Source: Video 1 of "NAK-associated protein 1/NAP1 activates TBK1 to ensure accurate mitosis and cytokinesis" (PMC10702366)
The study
The authors ask which adaptor protein works with TBK1 in mitosis. They remove candidate adaptors from human cell lines and examine TBK1 and cell division. For fast removal of NAP1 they made DLD-1 cells, a near-diploid human line, in which endogenous NAP1 carries an FKBP12F36V tag, so that adding the compound dTAGv-1 makes the cell degrade it.

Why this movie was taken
It is the untreated control for live imaging of these cells. No dTAGv-1 was added; according to the methods, untreated cells received DMSO, starting 1 h before imaging. The population was not synchronised. Grey is brightfield; red is H2B-mCherry, a chromatin marker introduced by transient transfection, so not all cells carry it. Single panel, 40× objective, one image every 3 min; the printed clock, read as hours:minutes, runs from 00:00 to 01:03. No scale bar is visible in the frames supplied.

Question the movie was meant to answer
In untreated cells, does a marked cell go through division during filming, and if so, with what timing and outcome?

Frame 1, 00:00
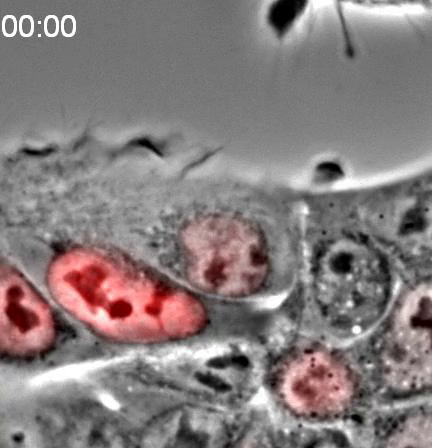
These DLD-1 cells, from a human colorectal carcinoma line, grow as an adherent epithelial sheet, here with a free margin where cells spread a thin, ruffled lamella onto bare substrate. To divide, such a cell condenses its chromosomes, dismantles its nuclear envelope, rounds up and aligns the chromosomes on a spindle. Once every kinetochore is attached, the sister chromatids separate and cytokinesis splits the cell. The study asks which adaptor works with the kinase TBK1 in this programme. Here tagged NAP1 should still be present, because no degrader was added, so the movie sets the baseline; neither NAP1 nor TBK1 is itself visible.

All clearly marked cells are in interphase or, at most, very early prophase. H2B-mCherry fills smooth-edged nuclei and is excluded from dark nucleoli, which normally disassemble as mitosis begins, and the marked cells remain flat. The dimmer nucleus near the margin has somewhat patchy chromatin, but one frame cannot tell early condensation from ordinary interphase texture. Brightness differences between nuclei probably reflect uneven transfection rather than compaction. An unmarked neighbour also keeps a round nucleus with a prominent nucleolus. Below the brightest nucleus, two dark parallel bars in an unmarked cell could be separating chromosomes or elongated nucleoli; without H2B I cannot decide.

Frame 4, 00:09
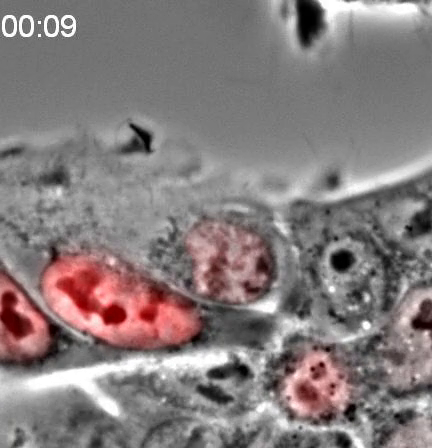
The dimly marked cell at the sheet margin is probably entering prophase. Its H2B-mCherry chromatin becomes finely granular, mostly in the last 3 to 6 min, while its nucleoli stand out less and the large one on its lower side loses its crisp outline. Condensin-driven compaction, together with Cdk1-dependent shutdown of rRNA transcription, would produce both changes; a focus shift is a weaker alternative, because the bright neighbour's nucleoli stay sharp and its chromatin does not gain this grain. The nucleus keeps a defined contour and its area, so its envelope is probably still intact. The cell's border with its unmarked neighbour has become more curved, possibly the start of rounding, but no bright phase edge marks a thickened body yet. The ruffling lamella beside it could belong to this cell or to the bright-nucleus cell, so it does not tell how spread the dividing cell is.

The other clearly marked cells keep distinct nucleoli and remain in interphase. The two dark bars in the unmarked cell have not moved apart in 9 min, which argues against ongoing anaphase, when chromosomes typically separate within minutes; elongated nucleoli now seem likelier.

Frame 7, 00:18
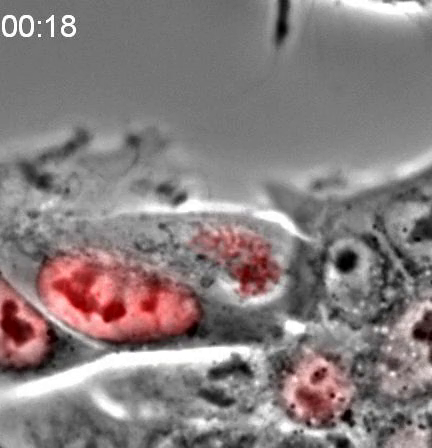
The marginal cell has passed from prophase into prometaphase, with nuclear envelope breakdown most likely between 00:15 and 00:18. Up to 00:15 its H2B-mCherry chromatin resolves into finer, denser grains and short threads inside a nuclear outline, while the remaining nucleolar patches fade. By 00:18 that smooth contour is gone and the chromatin has drawn into a ragged crescent of rod-like bodies, presumably condensed chromosomes, covering about a quarter less area with no loss of total signal. In other human cells, Cdk1 phosphorylates lamins and nucleoporins to open the nucleus, so microtubules can reach kinetochores. The gathering may come from a forming spindle, which is not visible. It may also come from actomyosin contracting on envelope remnants, which in U2OS cells draws chromosomes together in the first minutes after breakdown largely without microtubules; HeLa cells lack visible accumulation of this network [PMC6634967], and I do not know about DLD-1.

The cell body is rounding as well: a bright phase edge, absent at 00:09, now arches over it, suggesting a thicker cell under rising cortical tension. That edge is still long and shallow, so rounding is incomplete; the lamella beyond it ruffles on and may belong to the bright-nucleus neighbour.

The other clearly marked nuclei stay in interphase, and the unmarked cell's paired bars remain unseparated, further supporting nucleoli.

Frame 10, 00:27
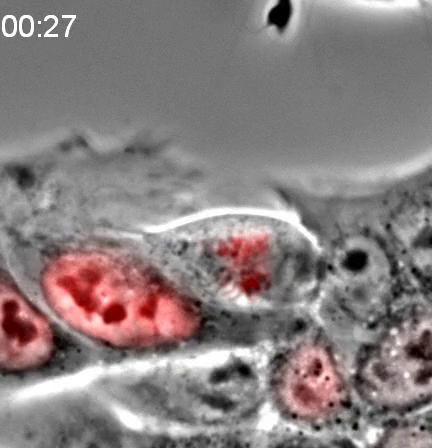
The marginal cell is in prometaphase, 9 to 12 min after probable envelope breakdown, and its chromosomes are gathering toward a plate. The H2B-mCherry crescent loses its trailing arm and narrows, mainly between 00:21 and 00:27, into a short band across the cell. One side of the band is nearly straight, while the other still bears protruding chromosome arms. Microtubule motors at kinetochores and chromosome arms probably drive this gathering on an unseen spindle. The band remains broad and uneven, with a paler gap above a dense knot that may be overlapping chromosomes, so alignment is incomplete. Sister separation has not begun, as expected while unattached kinetochores would keep the spindle checkpoint active.

Rounding has advanced: the bright phase edge is shorter and more arched, and the border toward the unmarked neighbour now bulges. The ruffled lamella beyond that edge looks continuous with the bright-nucleus cell and keeps ruffling while the dividing cell rounds, so it probably belongs mainly to that neighbour.

Other clearly marked nuclei remain in interphase.

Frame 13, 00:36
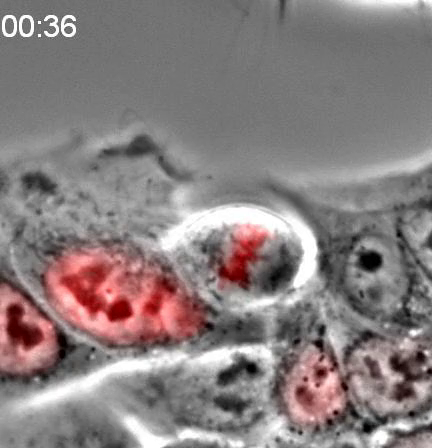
The marginal cell has brought most of its chromosomes to the spindle equator and is now in late prometaphase or early metaphase. At 00:30 the H2B-mCherry band has swung by about 40° and shifted toward the unmarked neighbour; it is still lumpy, with faint chromatin lying off it toward one side, perhaps a chromosome not yet aligned. By 00:33 that outlier is gone and the chromatin forms a narrow band across the cell, 15 to 18 min after probable envelope breakdown. Opposing microtubule pulls on sister kinetochores probably centre the chromosomes. At 00:36 the plate leans about 10° further and has moved back toward the bright-nucleus cell; its edges remain ragged, which could reflect spindle rocking and incomplete alignment or a plate seen obliquely. It is still one mass, so anaphase has not begun; whether the checkpoint is satisfied cannot be seen.

Rounding has advanced a good deal: the cell draws in its tapered end beside the bright-nucleus neighbour, which could itself have displaced the spindle, and its phase halo thickens, as expected when cortical tension and internal pressure raise the cell off the substrate. The other clearly marked cells stay in interphase.

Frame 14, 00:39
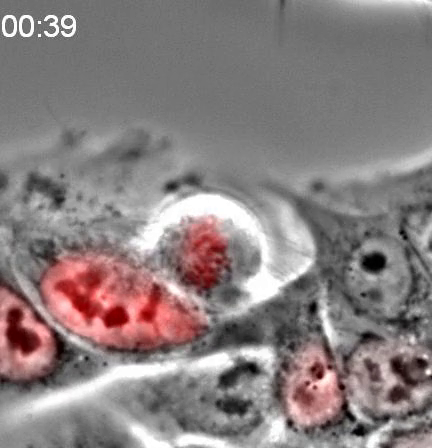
The marginal cell is still in mitosis, 21 to 24 min after probable envelope breakdown, and in this 3-min step it has pulled in its body strongly and probably tilted its spindle. The H2B-mCherry band of 00:36 is now a broader oval of fine grains, covering about a third more area with no loss of total signal, as expected if a metaphase plate turned partly face-on, showing chromosome arms end-on. Cortical pulling on astral microtubules, or the shape change itself, could rotate the spindle. Loosened alignment, a focus change or very early anaphase seen obliquely could look similar, but there are not two separate chromatin masses, so sister separation is not shown.

The cell body has drawn away from its unmarked neighbour, carrying the chromosomes about half a plate length toward the bright-nucleus cell and leaving a thin, bright apron with faint lines, perhaps retraction fibres, out to its former border. In other human epithelial cells such fibres keep a rounded cell tethered to its interphase footprint and help orient the spindle [PMC7614879], so letting go on one side could be what tips it here. The other clearly marked cells remain in interphase.

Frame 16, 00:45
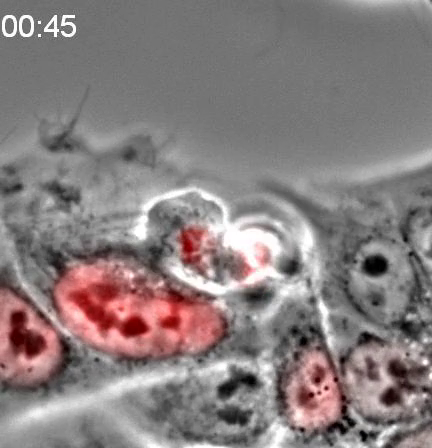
The marginal cell has separated its chromosomes and begun cytokinesis, 27 to 30 min after probable envelope breakdown. At 00:42 its H2B-mCherry oval widens into a nearly round disc of grains, about as wide as the earlier plate was long, supporting spindle tilt over loosened alignment. By 00:45 chromatin lies in two masses, their centres about 0.7 plate lengths apart, and a deep cleft on the free-margin side divides the body into two lobes. Presumably the checkpoint was satisfied, and APC/C activation let separase cut cohesin and Cdk1 activity fall, permitting RhoA-driven furrowing. So much separation and furrowing by 00:45 suggests anaphase began near 00:42 and perhaps slightly earlier, when sister sets stacked along the viewing axis would still have looked like one disc.

The lobe farther from the unmarked neighbour has a thin edge and looks flatter; the other is phase-bright and probably sits higher, as expected if the spindle divided obliquely. Its halo distorts and masks the chromatin, so the apparently split mass and faint material between the sets do not establish missegregation. Abscission is not shown. Other clearly marked nuclei remain in interphase.

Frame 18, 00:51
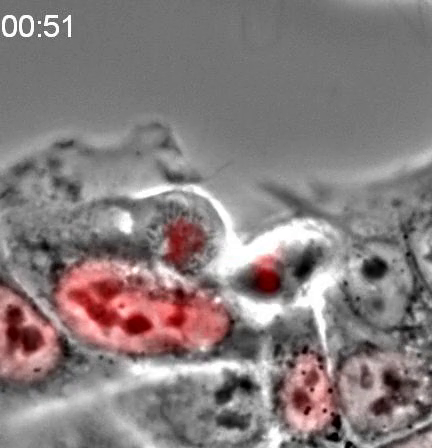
The marginal cell has moved through late anaphase into probable telophase, 33 to 36 min after likely envelope breakdown, and its furrow has nearly partitioned it. Its H2B-mCherry masses move farther apart at 00:48 and again, by less, at 00:51, consistent with spindle elongation and daughters crawling apart. The divided-looking mass of 00:45 reads as one by 00:48, and no chromatin is visible between the sets, so those features were probably halo distortion. A thin bridge or lagging fragment hidden by glare remains possible.

The daughter beside the bright-nucleus cell is flattening and extending along it, presumably as falling Cdk1 activity lets adhesions regrow. Its chromatin is paler and broader, perhaps early decondensation or just a flatter view, ringed by radial granules probably aligned on microtubules. Its sister stays phase-bright but lengthens toward the unmarked neighbour; its chromatin is a compact knot. The sister's tapered end points toward the first daughter, where an intercellular bridge may persist; abscission is not shown. Other clearly marked nuclei remain in interphase.

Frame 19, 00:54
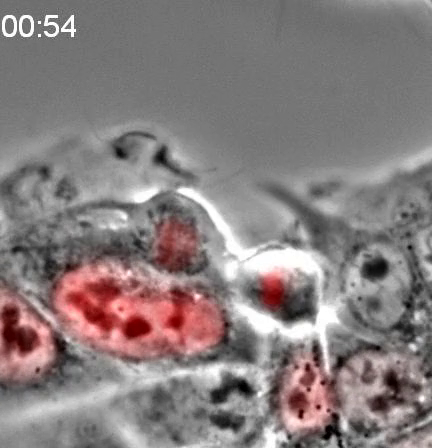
The daughters are in telophase and still moving apart, 36 to 39 min after probable envelope breakdown, the taller one shifting toward the unmarked neighbour. The flatter daughter's H2B-mCherry mass has become paler, smoother and larger with no loss of total signal. The dark granules around it have lost much of their radial order but remain clustered close to the chromatin. This fits early decondensation, probably with a new nuclear envelope forming and astral microtubules reorganising, though spreading alone would also thin the signal. No nucleolus or crisp nuclear rim is visible yet.

Its sister stays tall and phase-bright, and its chromatin is still a dense bar, probably a compact set seen edge-on rather than proof of slower mitotic exit. This cell has changed from elongated to blunt, with thin membrane folds on its free side, so its lengthening at 00:51 was not sustained spreading. A bright knot at the junction between the daughters could be the bridge or midbody region, but glare prevents identification and abscission is not shown. Other clearly marked nuclei remain in interphase.

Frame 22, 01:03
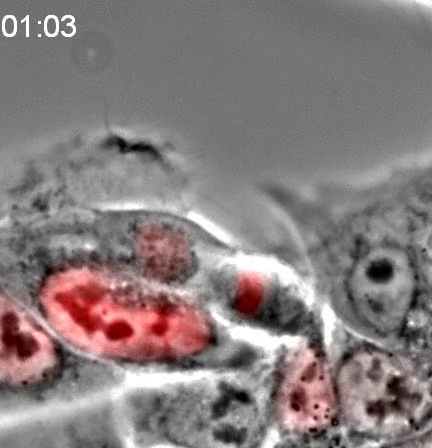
The daughters are leaving mitosis at 45 to 48 min after probable envelope breakdown and have stopped separating. Their chromatin masses draw back together by about a tenth, mostly by 00:57 and slowly after that. The flatter daughter's H2B-mCherry becomes paler, larger and finely granular inside a rounder outline, with dark granules packed around it; its total signal stays the same, so the paleness is expansion. This supports decondensation within a re-forming nucleus, with import probably driving growth, though no nucleolus is yet distinct. The sister lengthens and lowers between its neighbours as its halo thins and more cytoplasm shows, so this time respreading looks sustained. Its chromatin bar broadens only slightly and stays dense; viewing angle may account for part of that difference.

As a baseline, this untreated cell took about 21 to 30 min from probable envelope breakdown to anaphase and formed two daughters, each with one chromatin mass. Their H2B signals agree within about 10% and together match the mother's, so no large share of chromatin was lost or misdirected, though one or two chromosomes would escape this test. Glare hides their junction, so abscission is unresolved. Other clearly marked cells stayed in interphase, and the unmarked cell's bars never separated, as expected for nucleoli.

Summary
DLD-1 cells divide by compacting chromosomes, opening the nucleus, aligning sister chromatids on a spindle, then separating them and cleaving. One dimly H2B-mCherry-marked cell at the sheet margin did this within the movie. It probably entered prophase by 00:09, as its chromatin became finely granular and its nucleoli faded, and its nuclear outline disappeared between 00:15 and 00:18. The chromosomes narrowed to an uneven band by 00:27 and a plate-like mass by 00:33–00:36, presumably through spindle forces and checkpoint-controlled waiting. The cell then pulled in strongly by 00:39, and the plate probably tilted. Sister sets were separate and a cleft was deep by 00:45, so anaphase most likely began near 00:42. The daughters' chromatin moved apart until about 00:54, then drew back slightly. By 01:03 one daughter had paler, expanded chromatin and was flat; the other was beginning to spread, with chromatin still compact. The other clearly marked cells remained in interphase. NAP1, TBK1, the spindle and checkpoint activity were not visible.

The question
Yes: one marked cell divided. Separate sister sets were first seen at 00:45, 27–30 min after probable envelope breakdown (00:15–00:18); allowing for sets stacked along the viewing axis from as early as 00:39, anaphase began 21–30 min after breakdown. It produced two daughters, each with one chromatin mass; their H2B signals agree within about 10% and together match the mother's. The movie answers this clearly for the occurrence and approximate timing of division, but only partly for outcome. The key frames are 00:18, 00:33–00:36, 00:42–00:45 and 00:51–01:03. The 3-min interval and oblique plate limit precision. Halo and glare could hide a small lagging fragment or a bridge, and abscission was not resolved. One cell gives neither a population average nor its spread. Timing alone would not identify NAP1 loss: in the treated movies, one cell (Video 5) also separated its chromosomes about half an hour after breakdown, while another (Video 2) stayed in mitosis for about three hours.

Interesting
1. The cell pulled in sharply at 00:39, shortly before visible sister separation, leaving an apron with faint lines. Late adhesion release may have let the spindle tilt; in MCF10A cells, broken retraction fibres or lost adhesion misorient division [PMC7614879]. The retraction is clear; the tilt is probable, since the chromatin widened into a disc without losing signal; the link is a guess. Two cells in Video 5 also broadened their plates just before separating, so tilt may be common in these cultures. Imaging tubulin, paxillin and membrane in 3D, with adhesion release blocked, would test it.

2. The daughters differed: one flattened by 00:51 beside the bright-nucleus cell, while its sister stayed tall and its chromatin compact, although they received similar H2B. Oblique division or unequal neighbour contact could stagger respreading. The shape difference is clear; slower chromatin decondensation is uncertain because of viewing angle. Confocal volumes with lamin and a nuclear-import reporter, over many divisions, would separate these.

3. The small marked interphase nucleus below the dividing cell went from nearly round to about 1.4 times longer than wide, mostly between 00:24 and 00:42, without losing area, as another marked nucleus came alongside. Crowding may have squeezed it. The change began before the dividing cell's strong pull-in at 00:39, so that retraction did not start it, though earlier rounding may have helped. The reshaping is clear, its cause much less so. Tracking nuclear volume and cell borders near and away from divisions, or laser-cutting junctions, would test this.

